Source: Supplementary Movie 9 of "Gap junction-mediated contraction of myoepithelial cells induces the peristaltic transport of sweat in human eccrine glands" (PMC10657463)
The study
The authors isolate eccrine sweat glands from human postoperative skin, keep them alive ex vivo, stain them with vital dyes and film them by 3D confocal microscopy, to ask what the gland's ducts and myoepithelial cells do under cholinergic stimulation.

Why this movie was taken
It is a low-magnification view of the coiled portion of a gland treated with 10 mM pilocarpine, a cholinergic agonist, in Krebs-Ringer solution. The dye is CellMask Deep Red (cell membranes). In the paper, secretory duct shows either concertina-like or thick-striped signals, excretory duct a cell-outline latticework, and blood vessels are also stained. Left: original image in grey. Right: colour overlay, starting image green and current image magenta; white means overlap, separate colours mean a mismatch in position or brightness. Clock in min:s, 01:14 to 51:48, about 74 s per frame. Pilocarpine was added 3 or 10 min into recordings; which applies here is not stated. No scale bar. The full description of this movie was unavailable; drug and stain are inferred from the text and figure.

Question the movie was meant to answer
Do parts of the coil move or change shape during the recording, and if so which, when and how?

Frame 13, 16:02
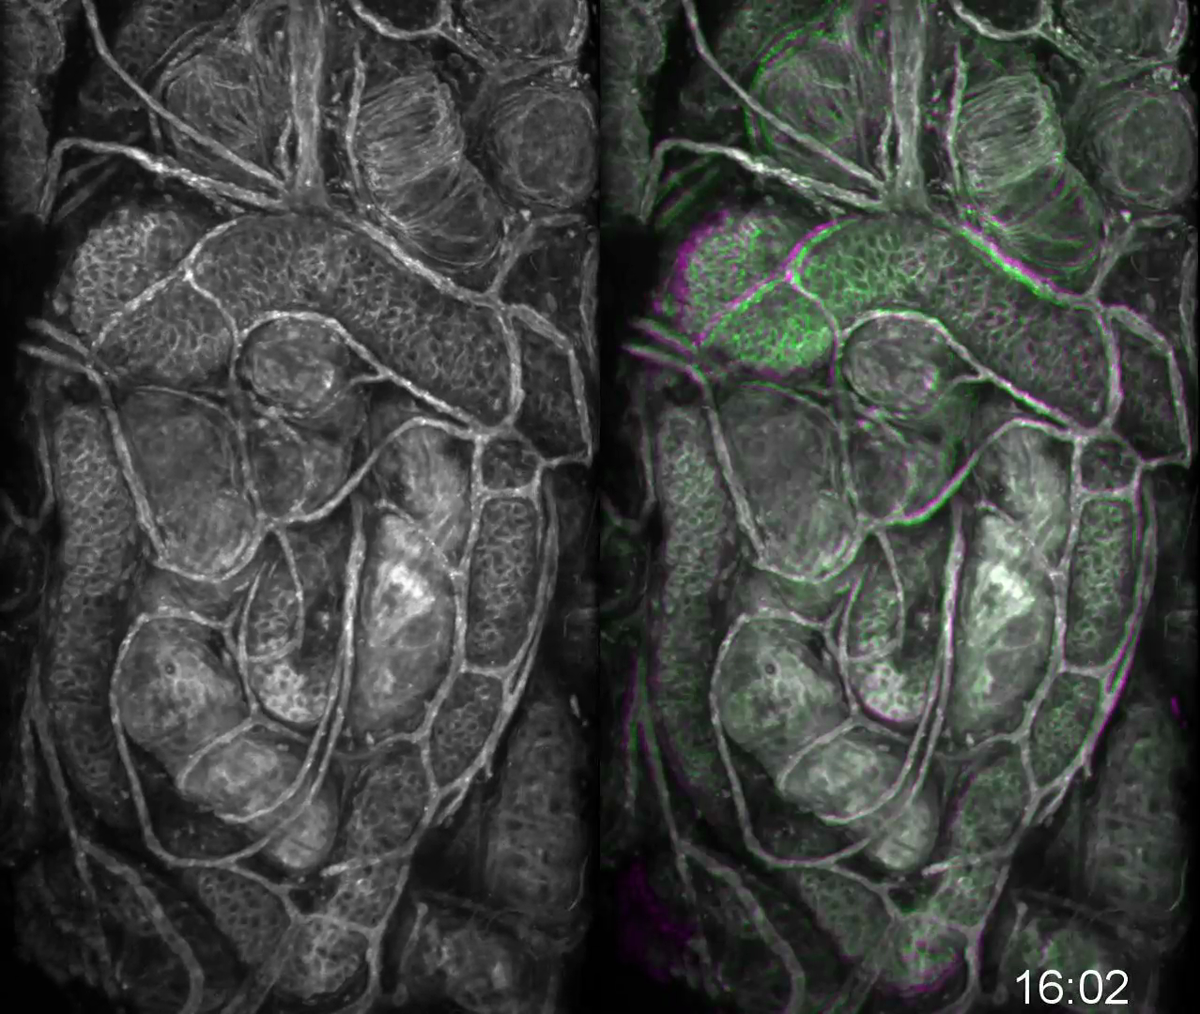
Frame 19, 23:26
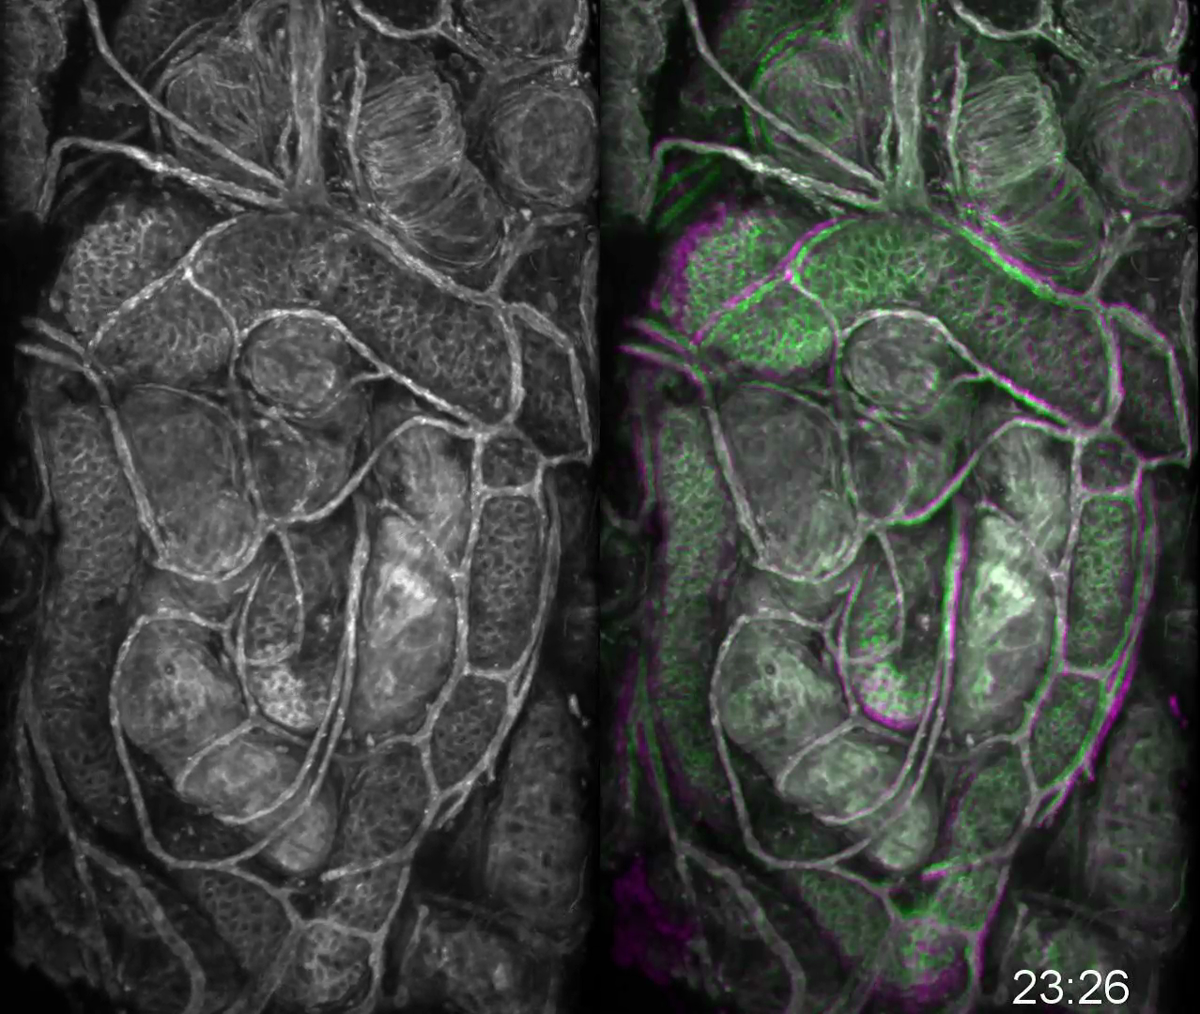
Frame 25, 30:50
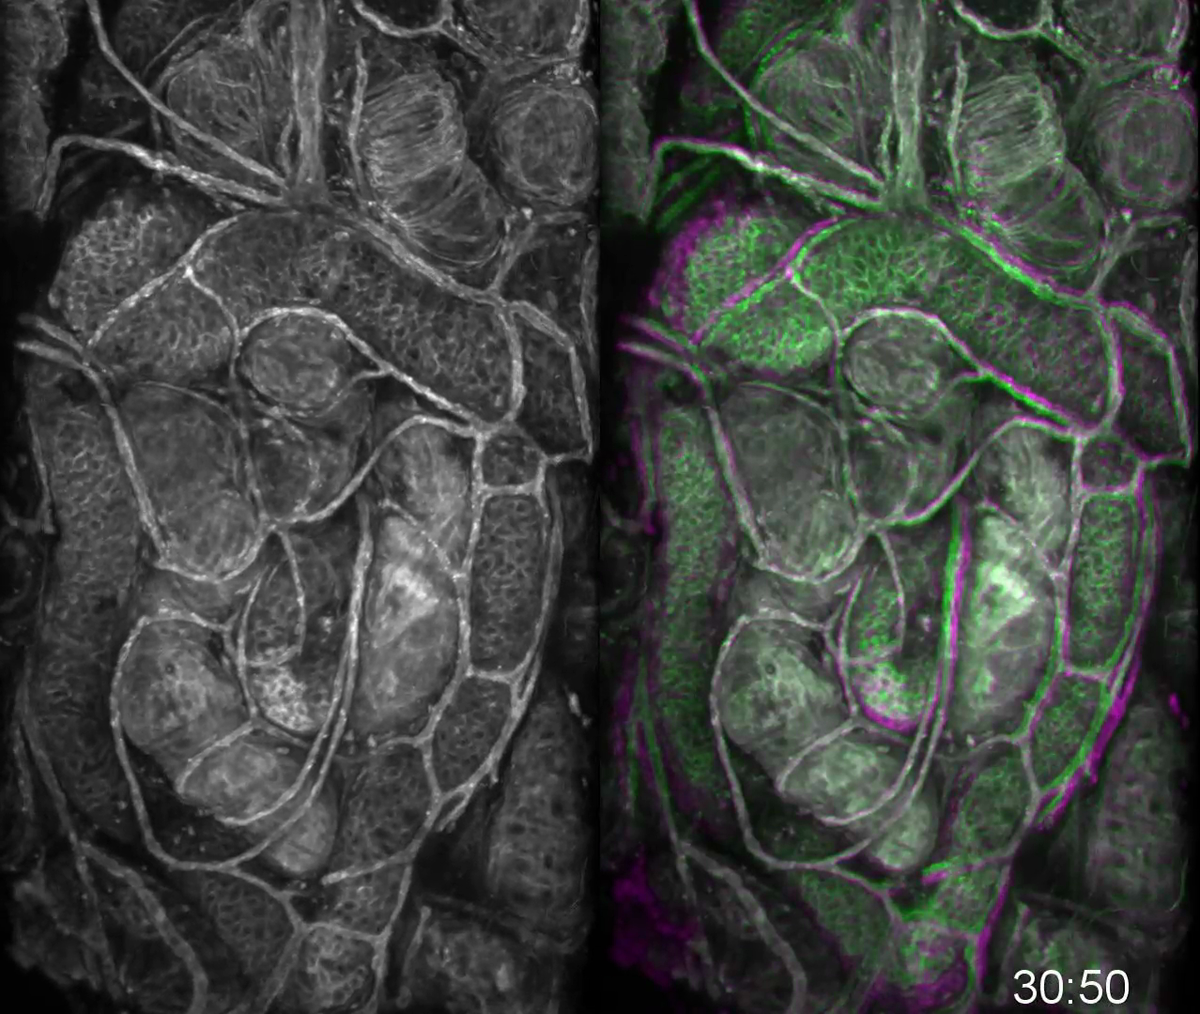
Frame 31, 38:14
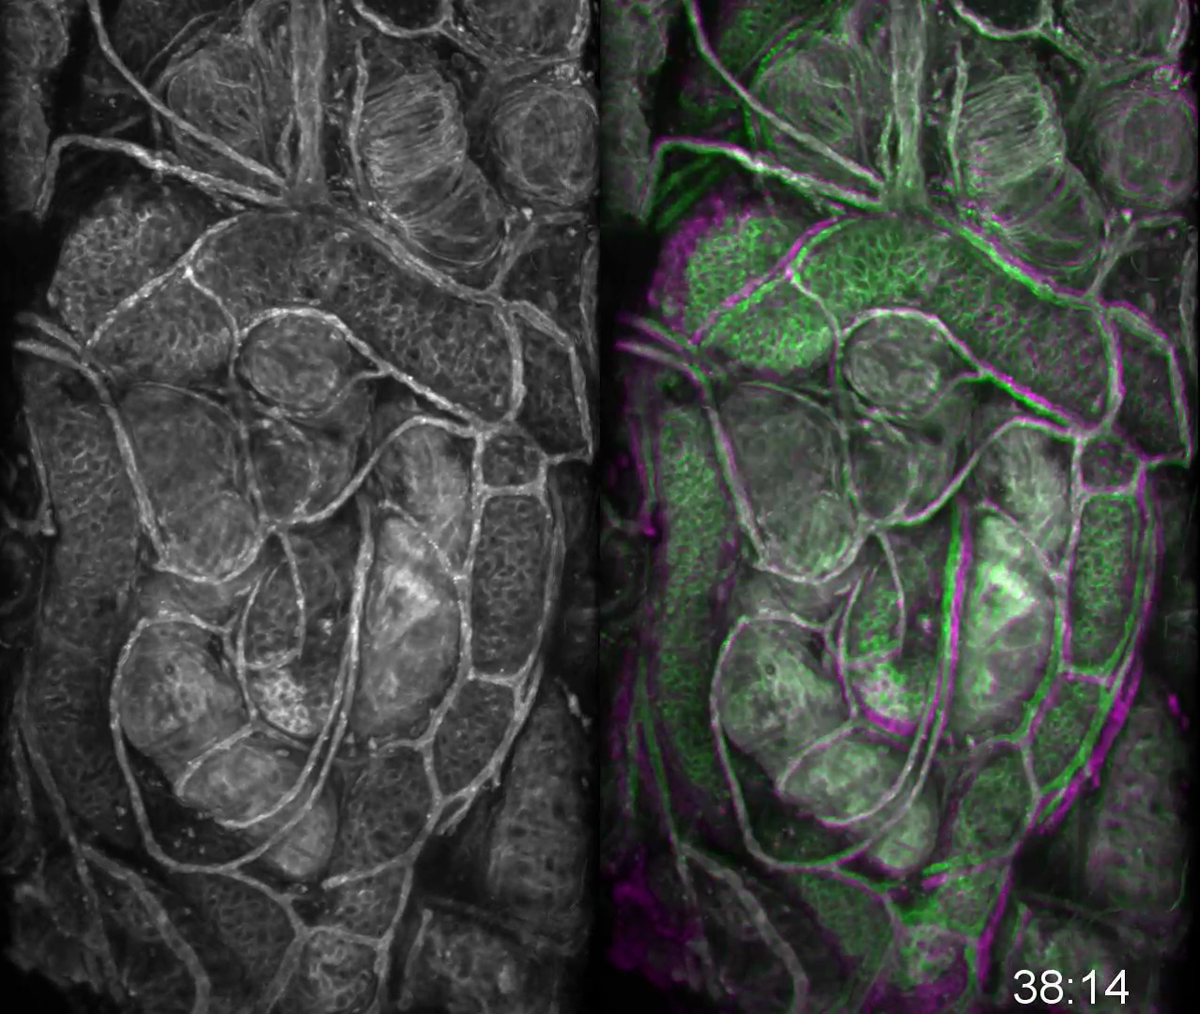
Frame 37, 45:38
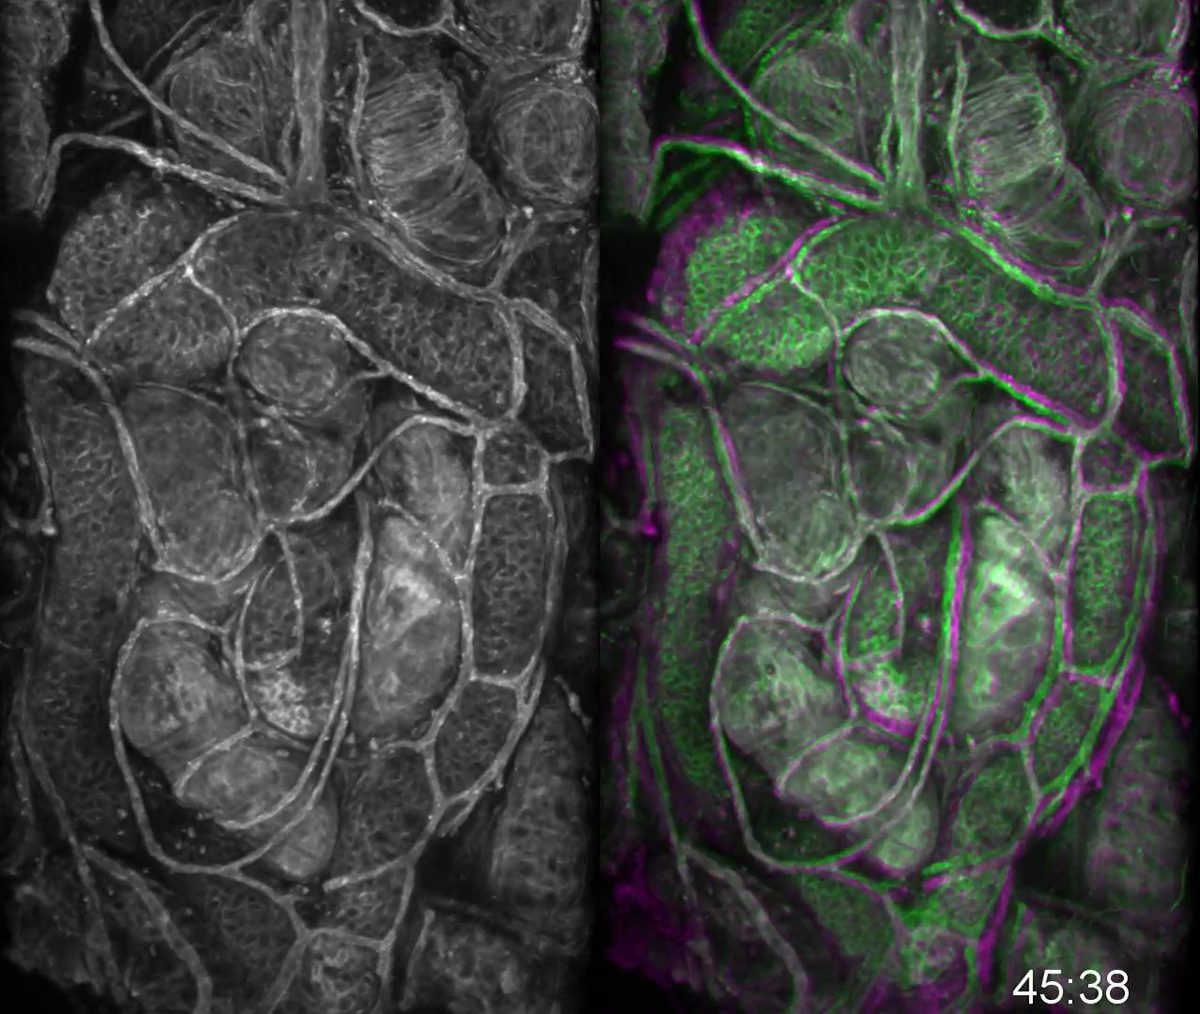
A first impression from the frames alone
The secretory coil contracts in one step, then separate excretory duct stretches distend slowly for 40 min. Seen: between 09:52 and 11:06 the striped tubule on the arch's rounded-end side withdraws its margin and several loops shrink together. From about 12 min the flanking ducts and far-end duct develop advancing outer margins in different directions, with continuous cell lattices, and they are still creeping outward at 51:48. Established: myoepithelial cells line the secretory tubule and not the excretory duct. Inference: secretory contraction and secretion pressurise a compliant duct, which would act as a reservoir and not only as a pipe. Epithelial swelling, or an outlet closed by dissection, could also produce lasting distension. The dye does not show the lumen.

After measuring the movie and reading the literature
Most sweat duct stretches widen after coil contraction
In one human sweat gland given a sweat-inducing drug, 4 of 11 tracked pieces of the secreting tube shrink in one step, and about 2.5 minutes later 6 of 9 tracked pieces of the drainage duct speed up their widening, which is still going on about 39 minutes later.

The tests that would settle the interpretation could not be run. This movie is a projection in which the lumen was not measured, none of the five movies opened gives a vehicle or inhibitor control for excretory duct, and outlet state is unknown.

What is seen, in one gland: between 09:52 and 11:06, 4 of 11 tracked secretory regions lose 4-7% of projected area in one frame, the largest frame change in the movie, and local. Three of the four recover at least half by frame 25, then shrink again; the fourth stays small. Small whole-field shifts overlap these later changes. Two frames after the step, 6 of 9 excretory regions jump to 2.6-3.4% growth per frame. By 51:48, 8 of 9 are 17-42% larger and still rising; the arch body is unchanged overall.

The order is not perfectly clean. Fitted onsets lie before frame 8 in four of the six jumping ducts, and 3 of 9 ducts had grown 3-5% by then. Vehicle secretory tissue in movie 1 drifts by up to 4.4% over its recording.

Cause is untested. In movie 13, 3 of 5 duct outlines widen near the time the paper's lumens open, and two do not. That favours filling for the early phase. Later, ED2's lumen falls by about two thirds while its outline stays near its peak, so a lasting wide outline can coexist with an emptying lumen. Late growth in movie 9 may therefore be wall swelling. I put filling with slow outflow at about 50%, epithelial swelling at 30%, geometry at 15%. A reservoir role is not shown.

The source paper (read; Figs 4-7 viewed) already reports secretory contraction followed by excretory distension, and says carbenoxolone inhibits expansion. What remains new is a time course: a common jump in 6 of 9 regions and no shrink phase in 8 of 9, in one gland, from outlines and not lumens. Its Supplementary Information PDF and Figs 1-3, 8 and 9 were not opened.

One side finding is worth a check by the authors. About 96% of the concertina region's shrinkage is present by 09:52 (movie 10), yet Fig. 6b marks pilocarpine at 10:00. Earlier addition, a clock error or spontaneous contraction could explain this.

Overall: the motion is real, largely a further case of what the paper reports, with an unusual course that needs the z-stack.

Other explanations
1. Duct epithelium swells (direct drug effect, salt and water uptake, ex vivo deterioration): about 30%. For: no shrink phase in 8 of 9 growing regions; lattice fading and coarser cells; slow growth before the step in 3 of 9; near-common jump; movie 13 outlines stay wide while lumens fall. Against: early movie 13 outlines rise near lumen opening; 2 of 5 ducts there and the arch body here hardly grow. It may act together with filling.

2. Outlet blocked by dissection: a form of the leading account that would explain persistence; untestable here.

3. Flattening, sinking or tilting of the coil in a projection: about 15%. For: vessels are displaced, the arch end changes early, and small whole-field shifts occur. Against: 8 of 9 lattice regions enlarge in several directions, while the bright secretory tubule changes only +2.4%.

4. Lateral drift, bleaching or splice: below 5%.

5. The 8->9 step is a jolt from drug addition: about 20% for the step alone. For: it coincides with 10:00, and vehicle tissue shows changes of similar size over its whole recording. Against: local, continues at 9->10, partly recovers in three of four.

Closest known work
Nearest, and the only paper opened: PMC10657463 (the source). Same drug, tissue, dye, and order of secretory contraction then excretory distension. What is left as new: in one gland, the outline growth of 8 of 9 duct regions with no shrink phase by 51:48, and a common jump in 6 of 9, where the paper's two measured ducts fill in sequence, peak and shrink. Outline and lumen are different measures, so the contrast is not like for like.

Seen as search openings only, not opened: PMC5479532 (fixed whole-mount 3D anatomy of human sweat glands), PMC8741770 (myoepithelial cell line), PMC9762774 (myoepithelial contraction in pulmonary submucosal gland).

Four searches gave no other live duct distension; a fifth was refused. Older physiology outside open access was not tested.

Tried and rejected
Rigid drift, bleaching, saturation, splicing. Piecewise onset fits gave frames 7.25-14.75, four of six jumping ducts before frame 8; I report them as evidence against a clean order and use the per-frame jump only for the main acceleration. Threshold widths in movie 13 were unreliable (jumps onto neighbouring tissue; ED1 rose only 50 to 51 px, ED2 59 to 63). Vehicle comparison for ducts failed, no excretory duct in movie 1; secretory blocks there changed -4.4 to +3.9%. Carbenoxolone movie 15: viewed, nuclei only, unmeasured. Movie 5: secretory deformation between 02:40 and 05:20, no lattice duct identified. Dropped from my first draft: that secretory loops simply relax while ducts grow, and that contraction alone cannot supply the late growth.

